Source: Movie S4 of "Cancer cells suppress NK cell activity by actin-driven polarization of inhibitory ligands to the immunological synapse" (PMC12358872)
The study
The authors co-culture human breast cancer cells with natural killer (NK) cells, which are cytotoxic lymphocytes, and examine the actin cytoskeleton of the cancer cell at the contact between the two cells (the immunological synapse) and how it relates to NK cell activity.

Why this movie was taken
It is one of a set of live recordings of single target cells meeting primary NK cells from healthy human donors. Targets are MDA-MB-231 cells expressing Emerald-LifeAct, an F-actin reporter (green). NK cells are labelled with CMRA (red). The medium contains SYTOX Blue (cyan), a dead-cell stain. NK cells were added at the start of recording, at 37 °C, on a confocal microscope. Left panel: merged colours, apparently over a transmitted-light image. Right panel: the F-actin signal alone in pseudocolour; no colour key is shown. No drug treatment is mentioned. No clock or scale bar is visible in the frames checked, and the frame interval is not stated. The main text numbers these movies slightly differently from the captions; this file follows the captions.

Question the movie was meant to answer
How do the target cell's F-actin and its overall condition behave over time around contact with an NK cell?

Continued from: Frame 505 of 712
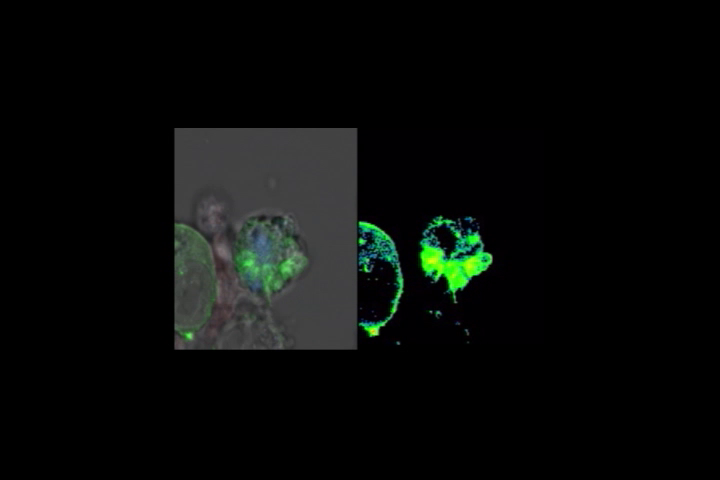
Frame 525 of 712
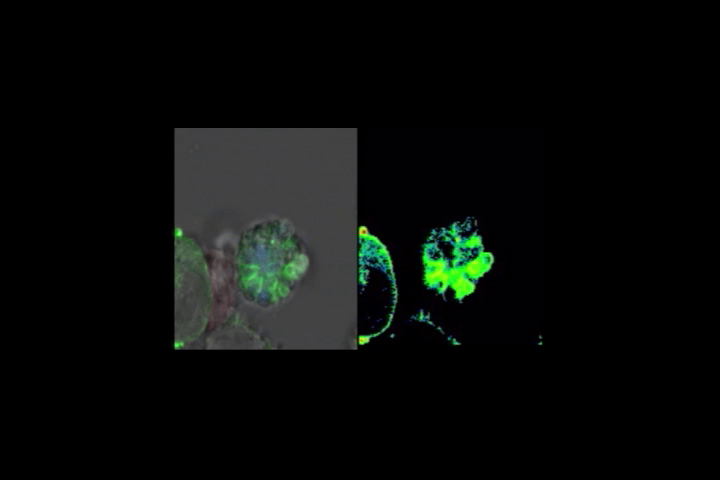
The injured cancer cell has let go of its downward tether and is reorganising its actin crescent into smaller blebs. The thread thinned, broke into beads and nearly vanished as the weakly expressing cell's edge drew away and smoothed, which fits a stretched adhesive link or retraction fibre better than NK-cell pulling. The middle lobe then rounded into a LifeAct-rimmed bleb, while the crescent opened into several ring-like folds, probably cortex reassembling around many small bulges.

The NK cell thickened from a narrow strand into a broad CMRA-labelled column between target and neighbour. The target's facing flank first grew tiny spikes, then flattened with a little more LifeAct, perhaps from adhesion or simple pressing; the main actin masses did not shift there. The weakly expressing cell raised a small, spiky LifeAct crest at the NK cell's lower end, a possible contact response, whereas the neighbour's new knob lies away from it.

The target's nuclear SYTOX signal has stopped rising: its main peak fell by about a sixth while the stained area stayed as large and more diffuse. That fits stained nuclear material spreading apart, or shifting partly out of focus, in a cell that is already permeable.

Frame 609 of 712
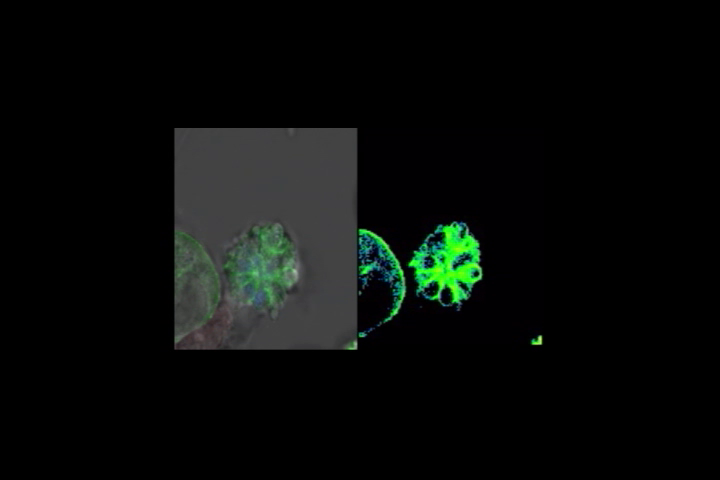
The injured cancer cell is dividing its interior into bleb-like lobes. The nuclear-end actin crescent has opened into LifeAct-rich spokes around reporter-poor pockets, with new hollow lobes first on the neighbour-facing side, then at the nuclear end. LifeAct has also returned to the far pole: the nuclear-end half now holds only about 1.3 times as much as the far half, down from more than twice, with the total unchanged, so actin was redistributed and the earlier polarity was not lasting. Apoptotic-body formation fits, with cortex rebuilding around bulges and contracting between them. Swollen vacuoles or a plane cutting through crowded surface blebs could look similar, though the neighbour's clear nuclear outline argues against a large focus shift.

The target's SYTOX signal is split into several patches, suggesting nuclear fragments, and has settled at a steady level below its earlier peak, as expected of dye bound to DNA in a permeable cell. One isolated image is far brighter, but the same patches return at their old level in the next, so this is an imaging jump rather than a burst of dye entry.

The NK cell withdrew from the gap and now lies under the neighbour, whose bulging edge and the target have drawn closer together. The target's remodelling continued as NK contact receded, favouring an internally sustained injury response. The neighbour shows no comparable blebbing.

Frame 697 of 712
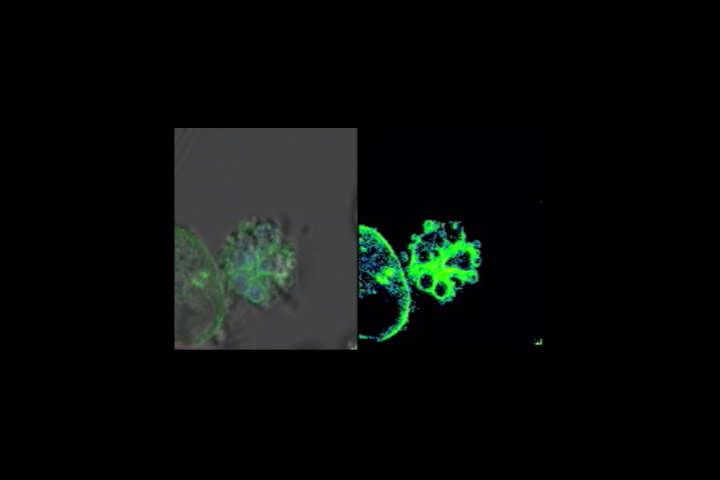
The injured cancer cell is settling into a cluster of membrane-bound lobes, several of which seem to hold nuclear material. The dense LifeAct patch at the far pole opened into hollow, actin-rimmed lobes, and the pocket on the outer flank widened, while the two nuclear-end lobes kept their shape and the spokes still converged on a central hub. The SYTOX-tinted patches sit inside several of these reporter-poor pockets, so nuclear fragments packed into forming apoptotic bodies are now more likely than the swollen vacuoles I suggested. The lobes still look joined at the hub, so separation is not shown. The multifocal SYTOX signal has held a steady level throughout, so dye entry has reached a plateau; the cell is permeable, yet its lobes keep their outlines, so it has not burst.

The NK cell slipped almost out of view beneath the neighbour, yet lobe formation continued, as expected of a death programme that no longer needs contact. The neighbour bulged until it nearly touched the target, but stays smooth and clear of SYTOX; its internal LifeAct clusters came and went, probably with focus.

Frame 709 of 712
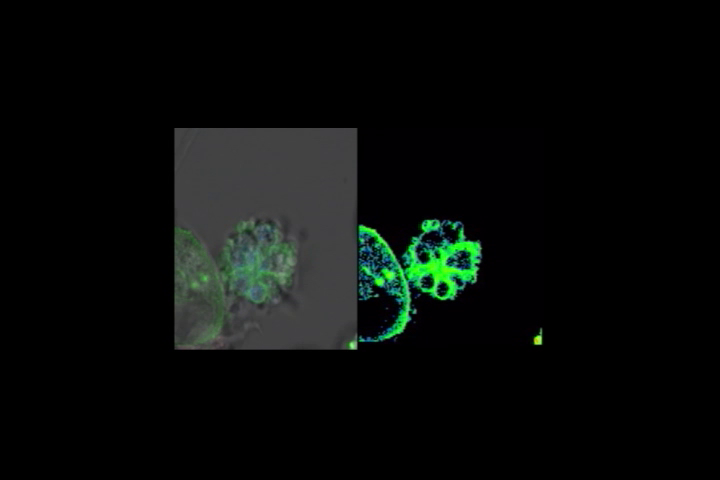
The injured cancer cell has nearly stopped changing, holding its cluster of lobes while blebs still turn over at its surface. The two nuclear-end lobes and the actin hub keep their arrangement, so the cortex around them is probably fairly stable. At the far pole, a LifeAct-dense bleb has opened into two small hollow rings, and the outer-flank lobe has gained a thicker, more continuous rim, consistent with continued local actin assembly. The lobes remain joined, so apoptotic-body formation looks advanced but unfinished.

SYTOX-stained patches stay within the lobes at a steady level, so the picture is of fragmented nuclear material in a cell that has become permeable but keeps its outline; bursting is still not shown.

The NK cell shows a little more CMRA along the neighbour's lower edge, where a thin, pale process, perhaps its lamella, now reaches below the target. It does not visibly touch the target, and no actin is recruited toward it. The neighbour stays smooth and SYTOX-negative, so it shows no sign of the same death.

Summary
An NK cell normally kills by adhering to a target and releasing perforin and granzymes into the contact, so that the target dies from within. Here the cancer cell began rounded, with a thin, continuous F-actin cortex (frame 1). A CMRA-labelled NK cell reached it by frame 17 and compacted against it by frame 55. The target then briefly lost its rim at the contact, swelled by about a fifth in cross-section (frames 45–95), formed a notch around the NK cell and gathered F-actin broadly on that side, most strongly near frame 121. This bias dissolved by frame 159 as the target shrank and blebbed, and perhaps shed pieces. A SYTOX signal emerged in its nucleus between about frames 115 and 160, rose fastest at frames 315–353 and peaked near frame 517. Later NK contact at the nuclear end (frames 227–323) was followed by an actin crescent that strengthened as the NK cell left (frame 351) and outlasted it (frame 485). By frames 609–709 the target had become a cluster of actin-rimmed lobes with several SYTOX-stained patches, fitting late apoptosis, probably NK-induced. The neighbour took up no dye and showed no such breakdown. Real durations are unknown because no frame interval is given.

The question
The movie answers partly. F-actin became biased toward the first NK contact (frames 103–121), reaching about 2.3 times the far half, but the dense region was much wider than the contact and gone by frame 159. Later accumulations (frames 351–485) persisted without tracking the NK cell, so they look more like blebbing and contraction than a stable synaptic structure. In other work, synaptic F-actin accumulation in cancer cells goes with resistance and less granzyme B in the target (PMC10585106); here a broad, temporary bias did not prevent death. The target's condition clearly worsened: swelling, then shrinkage and blebbing (frames 141–159), progressive permeabilisation to SYTOX (clear by frame 159, near its maximum by frame 485), then division into lobes (frames 609–709). Its staining became at least as strong as that of the target that dies rapidly in a companion recording of this set, if the two are displayed alike. The movie cannot show whether the early actin response delayed killing, resisted it or was part of the injury. One target, one focal plane and no NK-free control limit any causal claim.

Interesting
First, the target blebbed and contracted while SYTOX was only a trace, and the dye then entered over most of the recording, without visible actin recruitment to every later NK contact. This suggests granzyme- and caspase-driven death followed by gradual membrane failure rather than immediate lysis. Perforin doses that deliver granzymes can leave SYTOX-type dyes excluded (PMC3171411), so early exclusion does not rule out an early hit. I am moderately confident; a caspase-3 reporter with annexin V, with and without caspase inhibition, would test it.

Second, a LifeAct-rich arm disappeared beside the first NK contact, leaving a separate rounded body (frame 141). The target may shed perforin-damaged membrane, though early apoptotic fragmentation or NK-cell pulling is possible. Confidence is low; volumetric imaging with a calcium sensor and an ESCRT-III marker, plus perforin-deficient NK cells, would separate these.

Third, the nuclear-end crescent gained most of its F-actin (frames 315–363) just as dye entry was fastest, and the final lobes are joined at an actin-rich hub with SYTOX-stained patches in several of them (frames 697–709). Contraction thus continued in a leaking cell, and actin may help partition nuclear fragments into apoptotic bodies. I am fairly sure of the timing and arrangement, less sure of actin's role; a histone reporter with ROCK or myosin inhibition applied after blebbing begins would test both.

